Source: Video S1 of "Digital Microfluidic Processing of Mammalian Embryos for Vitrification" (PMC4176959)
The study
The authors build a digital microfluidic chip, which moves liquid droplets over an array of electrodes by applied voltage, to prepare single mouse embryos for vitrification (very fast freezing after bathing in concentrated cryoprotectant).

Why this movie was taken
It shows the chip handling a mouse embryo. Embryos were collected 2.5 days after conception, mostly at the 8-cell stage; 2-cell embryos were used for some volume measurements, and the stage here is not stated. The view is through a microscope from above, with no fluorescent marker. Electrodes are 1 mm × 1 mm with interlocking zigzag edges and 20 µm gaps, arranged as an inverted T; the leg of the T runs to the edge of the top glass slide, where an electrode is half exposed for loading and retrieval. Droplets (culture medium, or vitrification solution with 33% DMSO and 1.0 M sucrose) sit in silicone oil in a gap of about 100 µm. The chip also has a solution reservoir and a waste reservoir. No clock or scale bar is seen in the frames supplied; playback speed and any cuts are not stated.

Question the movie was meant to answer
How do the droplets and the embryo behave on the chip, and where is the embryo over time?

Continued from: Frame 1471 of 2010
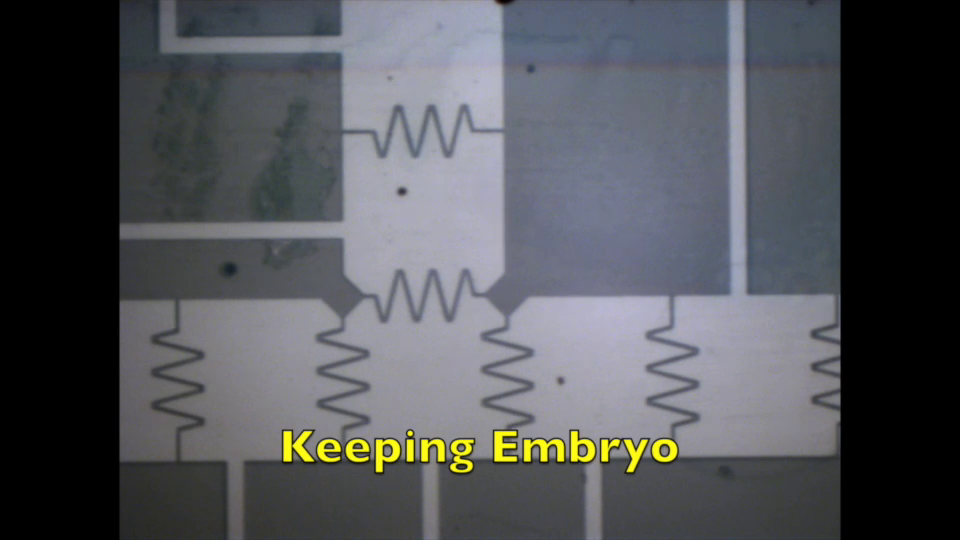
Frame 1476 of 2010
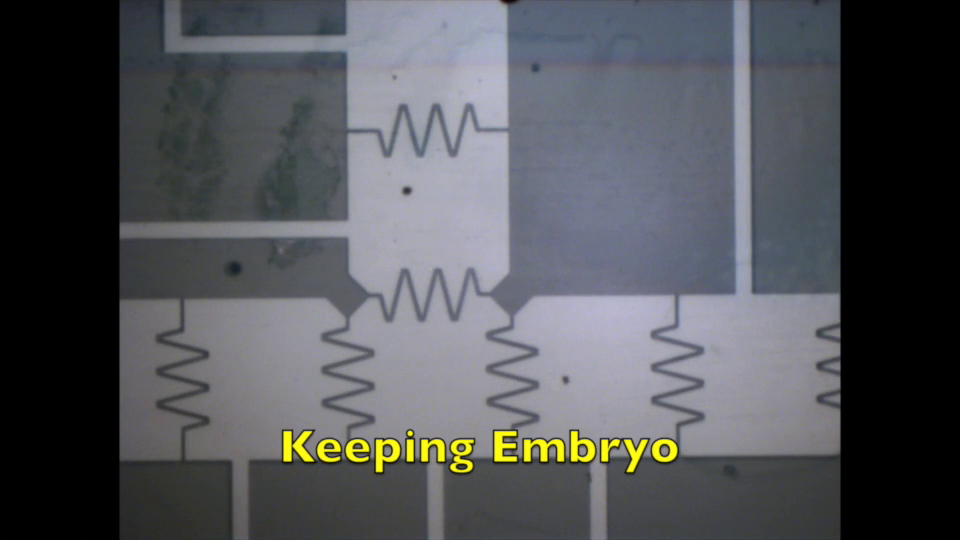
The embryo's bath is not visibly moved, divided or enriched in this interval. Electrodes, fixed debris and the embryo candidate all shift together by about 0.03 mm, so the chip or view is being moved and no electrically driven transport is seen.

The candidate keeps its place just beyond the crossbar's lower edge, as a passive embryo in a parked droplet would. Part of the droplet's outline can just be traced as a faint arc beside it, so the embryo probably lies at the lower meniscus, still enclosed in liquid. The arc is faint probably because the twice-enriched solution remains nearly index-matched to the oil, and too little of it shows to check volume loss. The blastomeres should still face about the same DMSO and sucrose, and exposure time simply accumulates. The useful test is whether the candidate leaves this spot when its droplet is next driven.

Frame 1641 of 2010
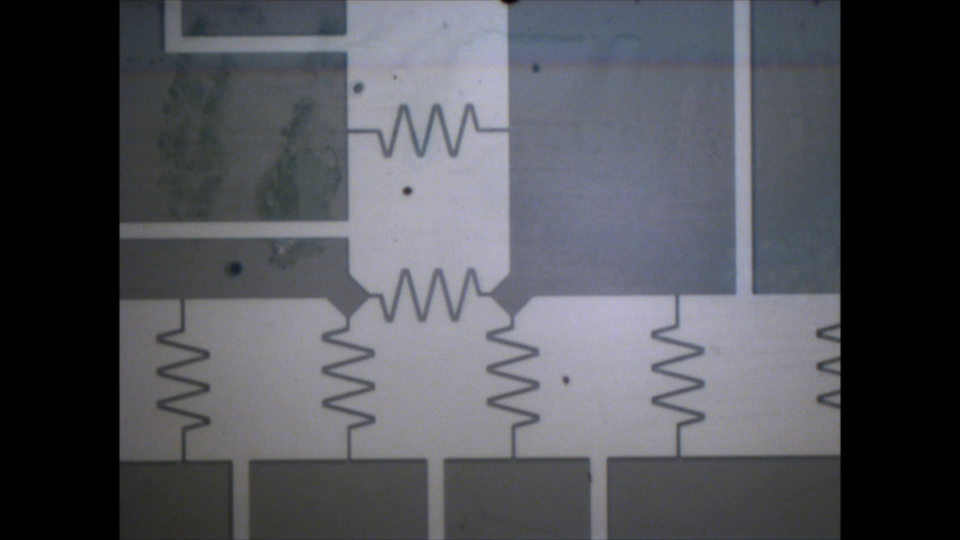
The embryo is carried with its retained half of the twice-enriched bath back to the leg and parked there. The candidate leaves its place beyond the crossbar, next appears inside the lower flank of a very faintly outlined droplet nearing the junction, and then rests beside the leg's edge, where the authors ring it. This confirms that it rides with the droplet. The trip, more than 3 mm, finishes in the first third of the interval; afterward the embryo does not visibly move.

The embryo rides passively: it sits at the trailing side on the crossbar, but ends at one flank, probably because turning the corner changes the droplet's internal flow.

The droplet's faint meniscus is still consistent with a solution nearly index-matched to oil, so the blastomeres should remain in roughly 25% DMSO and 0.75 M sucrose. The dark body is about 0.06–0.07 mm wide with a faint paler fringe that may be the zona. It is no larger than the core seen during the first mixing, so the cell mass probably stays dehydrated, though no view before exposure shows its starting size. The cleared junction permits another enrichment step.

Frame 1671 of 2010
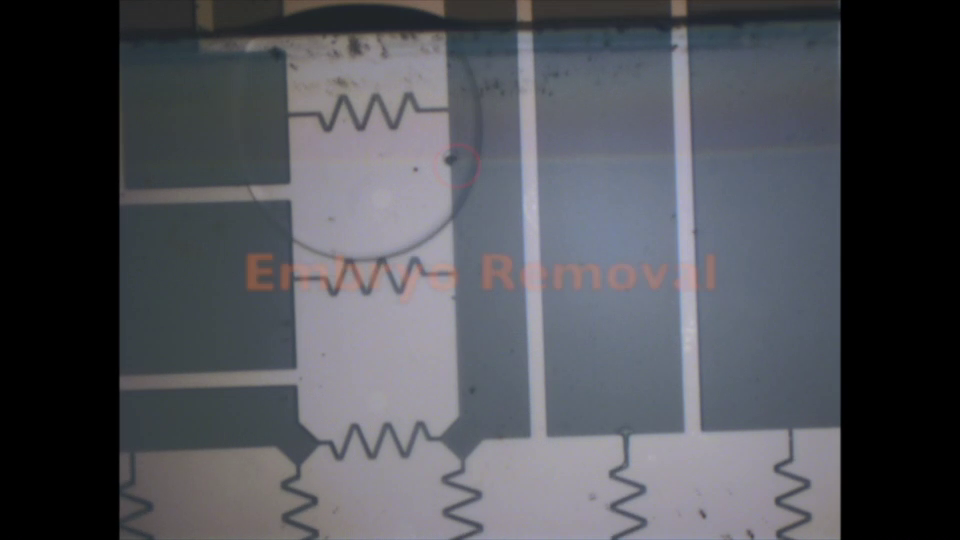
The embryo is now at the retrieval stage, just beneath the edge of the top slide. The scene dissolves to another recording captioned "Embryo Removal", so the trip up the leg and any further enrichment are not shown. The time spent in cryoprotectant is therefore unknown.

In the new scene the droplet first fits the leg's width, with a flattened rear along the zigzag fingers. Then its rear meniscus withdraws about 0.2 mm toward the slide edge and its flanks bulge past the electrode. That looks like rounding by interfacial tension as wetting force falls, perhaps with some pull toward the exit. The ringed embryo, about 0.07 mm wide, barely moves, so it is not stuck to the retreating interface.

The droplet's outline is clearer than before, so its solution may no longer be index-matched to oil, though lighting or focus could differ. The dark dome outside was already there, so it does not show liquid emerging. Blastomere shrinkage and survival remain unresolved.

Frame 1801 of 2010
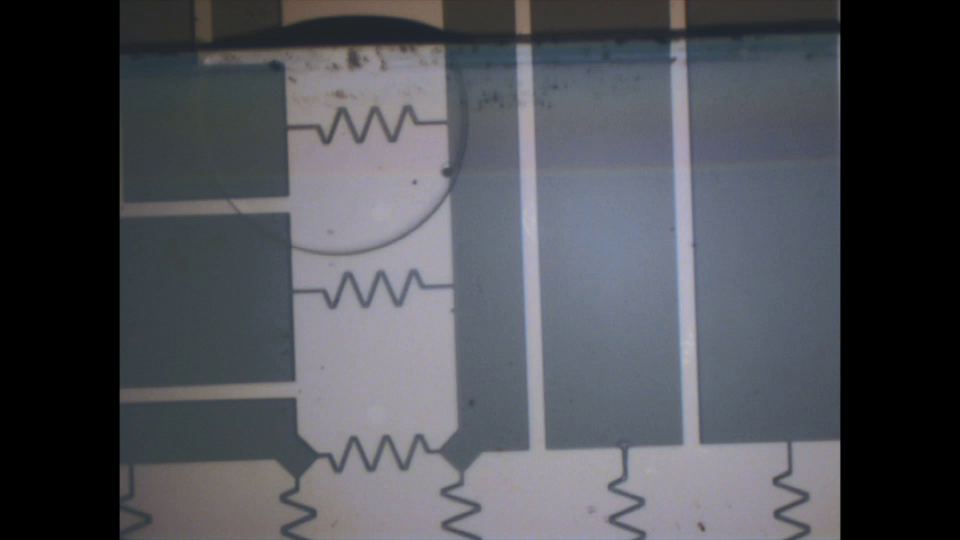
The embryo has not left the chip. Its droplet makes one more small retreat toward the slide edge and then rests. Early in the interval the rear meniscus withdraws about 0.1 mm and the flank nearest the embryo moves in, while the opposite flank bulges out. Interfacial tension is probably re-centring the liquid after the wetting force fell. The dome outside does not clearly grow, so I see no sign of liquid being delivered.

The ringed embryo stays fixed relative to the electrode, so the meniscus closes on it, leaving less than about 0.1 mm between them. My last note read its stillness only as not sticking to the interface; it also fits adhesion to the surface or being held in the roughly 100 µm gap. Interfacial tension may sweep it along when the rim arrives, or it could be left in oil. Cryoprotectant exposure continues meanwhile, but shrinkage and survival cannot be judged.

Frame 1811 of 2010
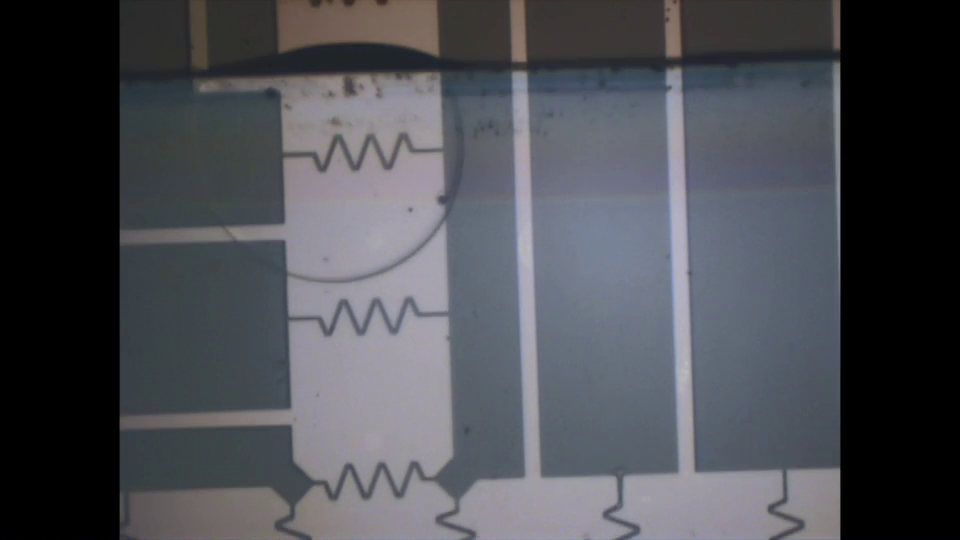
The embryo and its droplet stay at rest beneath the slide edge, with no sign of electrically driven transport or exit. Embryo, meniscus, electrode fingers, debris and the dome outside all shift together by about 0.17 mm, so the operator is moving the chip or the view. The move brings more of the exposed surface beyond the slide into sight, probably ready to follow retrieval there.

The embryo keeps its narrow separation from the meniscus and still appears bathed by the droplet, so its blastomeres should face the same solution for longer. Because nothing pulls on the liquid, this pause cannot separate a free embryo from one stuck to the surface or held in the gap. The dome keeps its size, which gives no evidence of liquid leaving the gap. The dark body remains about 0.07 mm wide, with no resolvable swelling or further shrinkage.

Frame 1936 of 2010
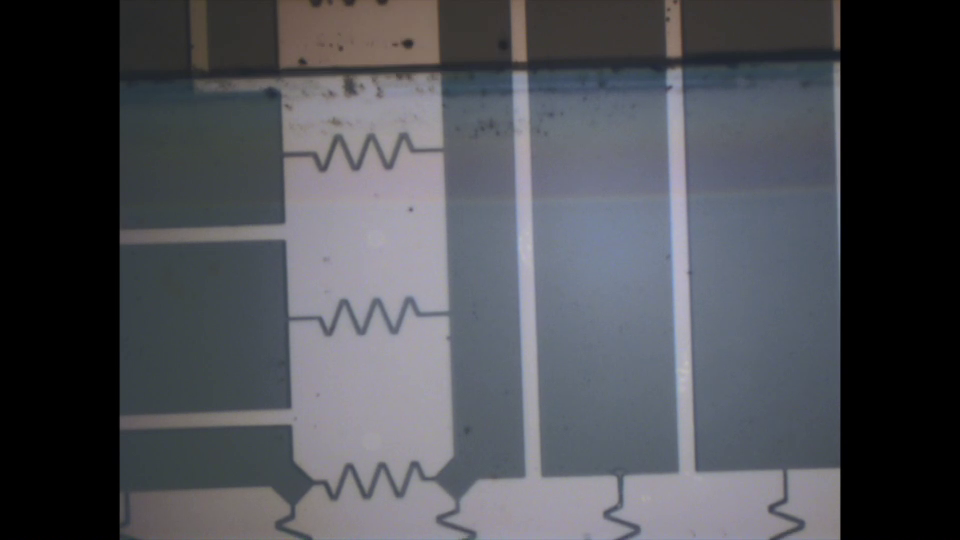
The embryo has probably now left the chip with its droplet, pulled out as liquid is withdrawn at the slide edge. After a still wait, a blurred tool, probably a pipette tip, reaches the outside dome. The meniscus then retreats and, by the time the dome has been drawn up tall, only a shallow cap remains under the slide. Finally both cap and dome are gone. Suction, helped by the continuous liquid path to the dome, probably drives this rather than electrical wetting.

The embryo leaves its place as the meniscus reaches it, while the smaller nearby speck stays behind in oil. This argues against my concern that the embryo was firmly stuck or wedged in the gap; the advancing interface or the outflow probably swept it along.

I cannot see it enter the tip. New specks on the exposed electrode, the largest about 0.06 mm, are probably residue, but one could be the embryo. Shrinkage and survival remain unknown.

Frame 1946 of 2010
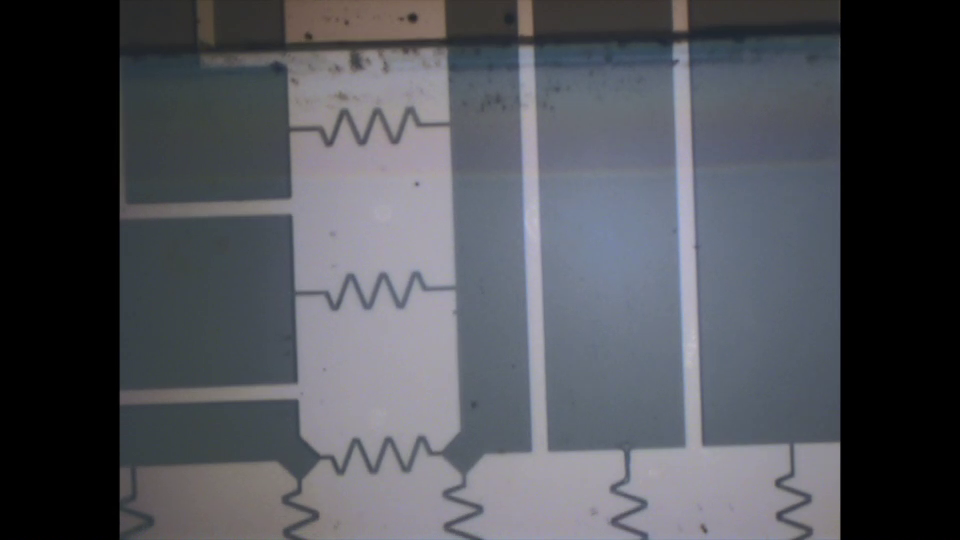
The embryo does not reappear under the top slide, so its removal with the droplet still looks complete, and nothing is being driven by the electrodes. The slide edge, electrodes and attached specks all shift together by about 0.15 mm and then rest. The operator is therefore moving the chip or the view again, probably to check that the leg and junction are empty.

The leg shows no meniscus and no body of 0.07 mm or more where the embryo had rested, only the smaller speck left behind in oil. The move also brings back into view an elongated dark body of about 0.05 mm on the crossbar. It was already in that place while the embryo was still under the slide edge, so it is debris and not a stranded embryo.

The largest speck on the exposed electrode has kept its place, which fits dried or adhering residue but does not exclude an embryo left behind. Recovery into the tip, cell shrinkage and survival remain unproven.

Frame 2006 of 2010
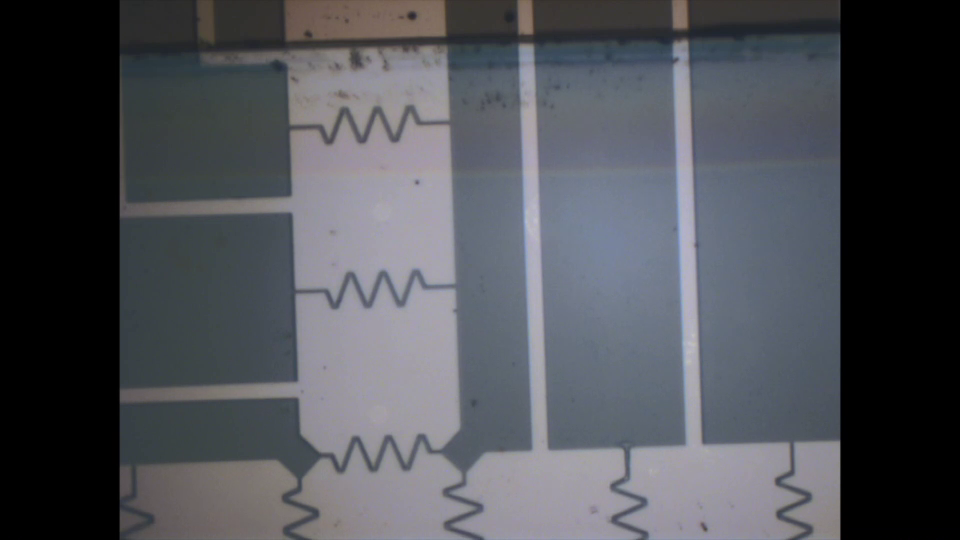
The system does not visibly change before the movie ends: no embryo, meniscus or droplet returns to the leg or the visible junction. The electrodes and attached specks now stay still, so the view has settled and nothing is being driven. The speck left behind on the leg, the elongated body on the crossbar and the largest speck on the exposed electrode all keep their places. That fits adhering debris or residue, although an immobile embryo stranded outside the slide would look equally still.

An empty leg after the pause supports the embryo having left with its droplet, since a residual droplet under the slide should still show a meniscus unless it was nearly index-matched to oil. Across the movie, the embryo behaves as a passive passenger, kept in by the oil boundary through merging, splitting and parking. Its arrival in the pipette and its survival are not shown, and the extent of its blastomeres' shrinkage cannot be measured without a view before exposure.

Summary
A preimplantation mouse embryo travels passively inside droplets that energised electrodes wet and pull, while surrounding oil keeps it enclosed. By frame 321 the loading droplet has passed beneath the top slide, and by 446 the ringed embryo rests at its trailing meniscus. After a cut (about 476), a second, probably cryoprotectant, droplet is dispensed (about 515–533) and merges with the embryo's droplet (about 713–725). The joined droplet is shuttled along both arms and the leg, its streaks fade, and it is split at about 861–865. The embryo's half is parked on the leg and the other removed by 1071. A second dispensing, merge and shuttling lead to splitting at 1341–1361, and the embryo's half returns to the leg by about 1529. Equal mixing would give about 16%, then 25% DMSO, so the blastomeres should lose water in steps while DMSO enters. Another cut (about 1671) leads to retrieval; at about 1893 liquid is withdrawn at the slide edge and the embryo leaves its place. The chip remains empty through 2006.

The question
The movie answers partly. Droplets are dispensed, merge, mix, split and park reliably, and the embryo goes with the retained half both times. It is ringed at the trailing meniscus (446), at a flank before the first merge (481–653), on the leg (about 1032, 1547–1621) and beneath the slide edge (1673–1785). It can also be seen unringed during both shuttling phases (733–741, 793–801, 1193–1261), on the way up the leg (957–969) and on the crossbar (1365–1490). It usually ends near the meniscus and away from the splitting neck. It is lost just after the first merge, just after the second split (1349–1361) and during suction (1893 onward). Entry into the pipette is not seen. Cuts mean that one embryo cannot be followed throughout, and total exposure time is unknown. Survival is not shown.

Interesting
1. The embryo often stays in place on the chip while liquid moves past it, and moves when a meniscus arrives (797–801, 957–973, 1673–1893). The oil boundary, not the internal flow, may be what carries it. The roughly 100 µm gap may hold or flatten the zona, or flow near the plates may simply be weak. The pattern is fairly certain; the cause is a guess. Comparing gap heights with side views and checking zona integrity would separate these.

2. During the first mixing (733–797) a dark core about 0.06 mm wide lies off-centre in a paler ring about 0.10–0.11 mm across; debris of similar size has no ring. This is probably a dehydrated cell mass within its zona, and the core is still about 0.06–0.07 mm at 1641. Confidence is moderate, because an optical fringe could contribute and no view before exposure gives the starting size. Higher-magnification imaging of one embryo, with a medium-only control, would test it, followed by culture to blastocyst.

3. Streaks after each merge (725–745, 1197–1205) show uneven solution while the embryo sits to one side. Its blastomeres might briefly meet a concentration unlike the droplet average. The streaks are clear; the exposure difference is a guess. Dye in the added droplet, imaged with the embryo, would test it.

